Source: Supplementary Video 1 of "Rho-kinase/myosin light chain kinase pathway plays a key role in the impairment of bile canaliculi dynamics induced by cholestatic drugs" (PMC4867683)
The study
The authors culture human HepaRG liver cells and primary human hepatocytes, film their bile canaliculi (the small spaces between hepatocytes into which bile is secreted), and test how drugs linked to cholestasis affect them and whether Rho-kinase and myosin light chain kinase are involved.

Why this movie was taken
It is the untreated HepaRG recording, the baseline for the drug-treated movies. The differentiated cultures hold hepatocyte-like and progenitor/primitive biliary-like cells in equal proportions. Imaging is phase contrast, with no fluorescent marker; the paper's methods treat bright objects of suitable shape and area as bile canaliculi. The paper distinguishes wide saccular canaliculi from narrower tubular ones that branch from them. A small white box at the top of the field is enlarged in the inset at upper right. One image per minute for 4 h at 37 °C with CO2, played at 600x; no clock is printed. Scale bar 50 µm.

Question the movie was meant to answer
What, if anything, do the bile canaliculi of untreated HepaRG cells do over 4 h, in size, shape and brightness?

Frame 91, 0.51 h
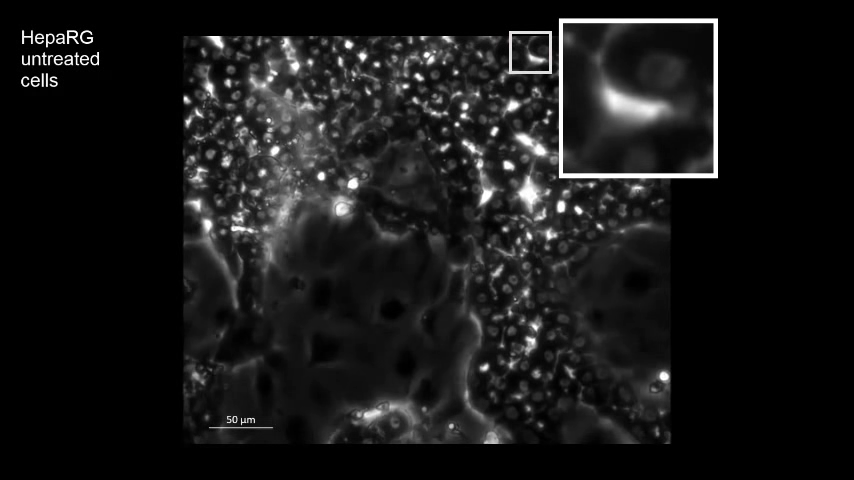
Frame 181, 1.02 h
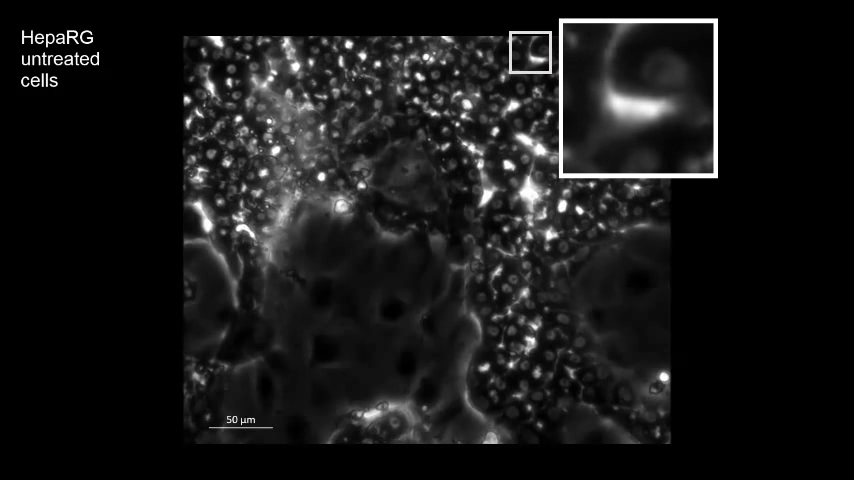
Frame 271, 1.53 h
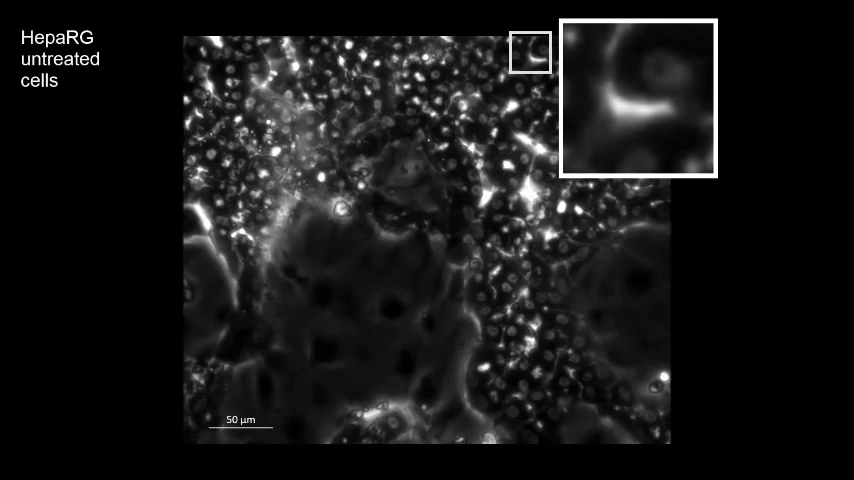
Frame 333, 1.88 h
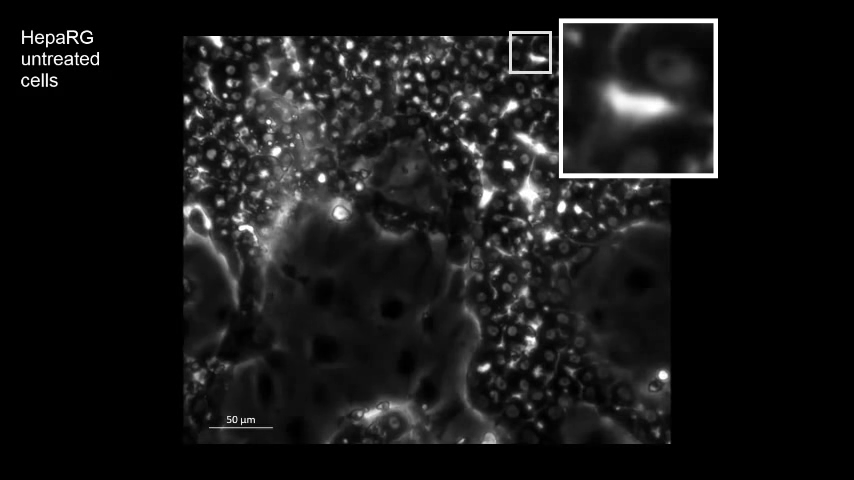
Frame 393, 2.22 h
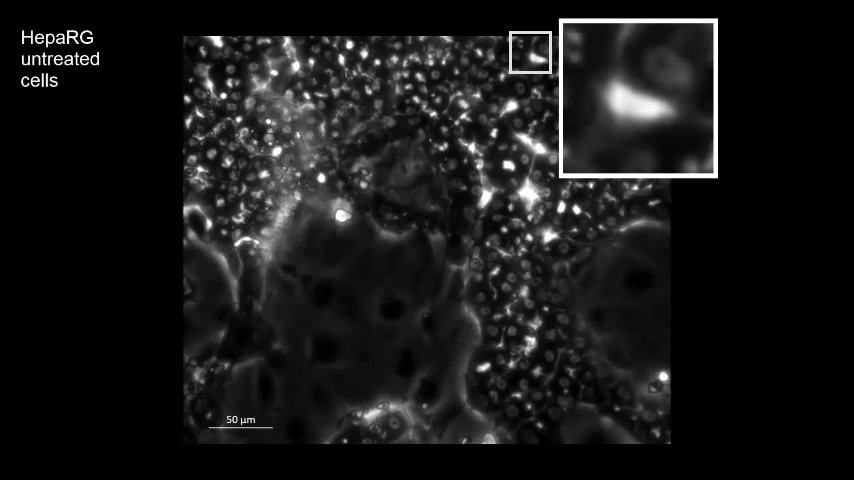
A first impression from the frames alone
A faint third limb leaves the enlarged canaliculus early and fades before and during its large dilation, possibly an outlet that closes. Seen: from about 0.34 to 1.8 h a faint diffuse streak leaves the outer corner of the body, so body, arm and streak form a Y. It weakens from about 2.06 h and is almost gone by 2.4-2.7 h, while the body fills to its peak. It does not clearly return by 4.00 h. Established: saccular canaliculi connect to narrow tubular ones, and lumen volume depends on outflow as well as secretion. Inference: if the streak is a tubular outlet, its narrowing would make the body fill without any change in secretion, and would explain why this dilation was larger and longer than the first. Alternatives are an out-of-focus cell border, a phase halo that changes with lumen shape, or a tilting neighbour.

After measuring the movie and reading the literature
Faint streak beside bile canaliculus dims, never vanishes
In one bile-filled space between human liver cells, a faint streak at its corner slowly loses about half its contrast near the root but was still there in all 355 frames measured, so an outlet that closes and makes the space swell is not supported.

The test this idea most needs, a tracer or canalicular marker showing that the streak is a lumen whose flow stops, cannot be run on phase-contrast video of one canaliculus. What can be tested is whether the streak goes away, and whether it does so as the lumen fills.

The limb is real. With contrast raised, a diffuse band runs from the lower-left corner of the body between two neighbouring hepatocytes. Measured from the moving edge, its ridge is present in 354 of 355 frames at 15 px and 355 of 355 at 20-30 px. The same kind of detector swept around the body finds a steady ridge only at the streak's bearing, and it can register a loss: a thin upper-left branch falls from 15.5 to about 3 by 0.75 h.

The reader was right that it dims. Near the root, contrast falls from 28 grey levels in the first hour to 18 at 2.0-2.25 h, 17 at 2.5-3.0 h and 12 at the end. That decline begins near 1.25 h, before the main dilation, and it counts for the outlet idea. But the streak does not disappear, and its distal part, about 6 um out, dips to 15 at 2.0-2.25 h and is back at 24.5 at 2.5-2.75 h, when the body swells to its peak. The overall anticorrelation of root contrast with area (rho -0.61) does not hold within either half: +0.45 before 2 h, -0.09 after, and positive further out. The root also keeps dimming from 3 to 4 h while the body shrinks.

The chlorpromazine movie shows the same field, closest to the end of the untreated recording (0.88, against 0.65 for the start, 0.04 flipped). The streak is still there, weaker at some positions around 1.0-1.5 h, and appears as a thin beaded line reaching the body between the same cells. That this recording followed directly is inferred from the registration.

The best reading is a persistent border or strand between two cells. Whether it is border or lumen, and why its root dims, is untested. Blurring with swelling, my first mechanism, is not supported: width does not follow area and is greatest at 1.5-2.5 h. Body halo may add to the root signal.

The paper analyses this canaliculus in Fig. 5 and Supplementary Fig. 2 and follows only the upper arm. It does not mention the streak. Its scheme of saccular lumens emptying into tubular ones, and of lost connections in fasudil-dilated canaliculi, already holds the general idea. My searches found no report of this sequence, but with the disappearance unconfirmed little is left to claim.

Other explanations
1. Tubular outlet that closes, so the body fills. For: root dimming starts about 1.25 h, before the main dilation (2.25-2.6 h), and contrast at 15 px is anticorrelated with area (rho -0.61). Against: before 2.0 h root contrast rises and falls with area (rho +0.45), and after 2.0 h it is unrelated at 15 px (-0.09) and positive at 20-30 px (+0.41 to +0.59), so the overall anticorrelation is two different levels, not a coupling; the distal streak rebrightens with the dilation; the root keeps dimming from 3 to 4 h while the body shrinks; the connection that visibly changes is the upper arm. The deciding test, tracer or canalicular marker through the streak, cannot be run. About 8%.
2. Phase halo of the body only. For: the root lies in the body's glow. Against: the ridge has one bearing, reaches 6 um or more, and remains as the body shrinks in the chlorpromazine movie. About 10%; probably contributes at the root.
3. Open tubular lumen that stays connected. For: the beaded strand reaching the body at chlorpromazine frames 261-301; heads toward a bright canaliculus outside the box. Against: dim and broad, no tracer. About 12%.

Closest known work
PMC4867683 (source, opened): nearest. Same canaliculus; opening and closing of a saccular-tubular connection, and with fasudil, loss of connection and dilation. It follows the upper arm, not the streak. Left as new: only that a faint streak at another corner dims near its root, n = 1, cause unknown.
PMC8272035 (opened, passages): untreated HepaRG canaliculi constrict and dilate gradually; entacapone dilates them; no outlet analysis in the passages read.
PMC4743477 (opened, passages): highlight of Reif et al. 2015, repetitive swelling and collapse in mouse hepatocyte cultures; no single-outlet closure in the passages read.
PMC10481669 and PMC9930133 (not opened, abstracts only): obstruction or pressure, dilation and apical bulkheads; different system.

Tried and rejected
My own earlier mechanism, border blurring as the lumen swells and sharpening as it shrinks: dropped for the untreated movie, because width does not follow area. A narrow-window detector control: invalid, it missed the known streak, replaced in a check. Fixed sampling lines alone: repeated at fixed distance from the moving edge, because the corner moves. Lead-lag: one slow excursion in one canaliculus, so signs only. Frames before about 0.2 h: coarse compression blocks. Near-duplicate frames (53 of 354 differences below 0.05): do not affect slow trends. Tracing beyond the inset: the printed box border hides the gap. Chlorpromazine inset after about 2.1 h: sampling lines lose the streak, so not used.

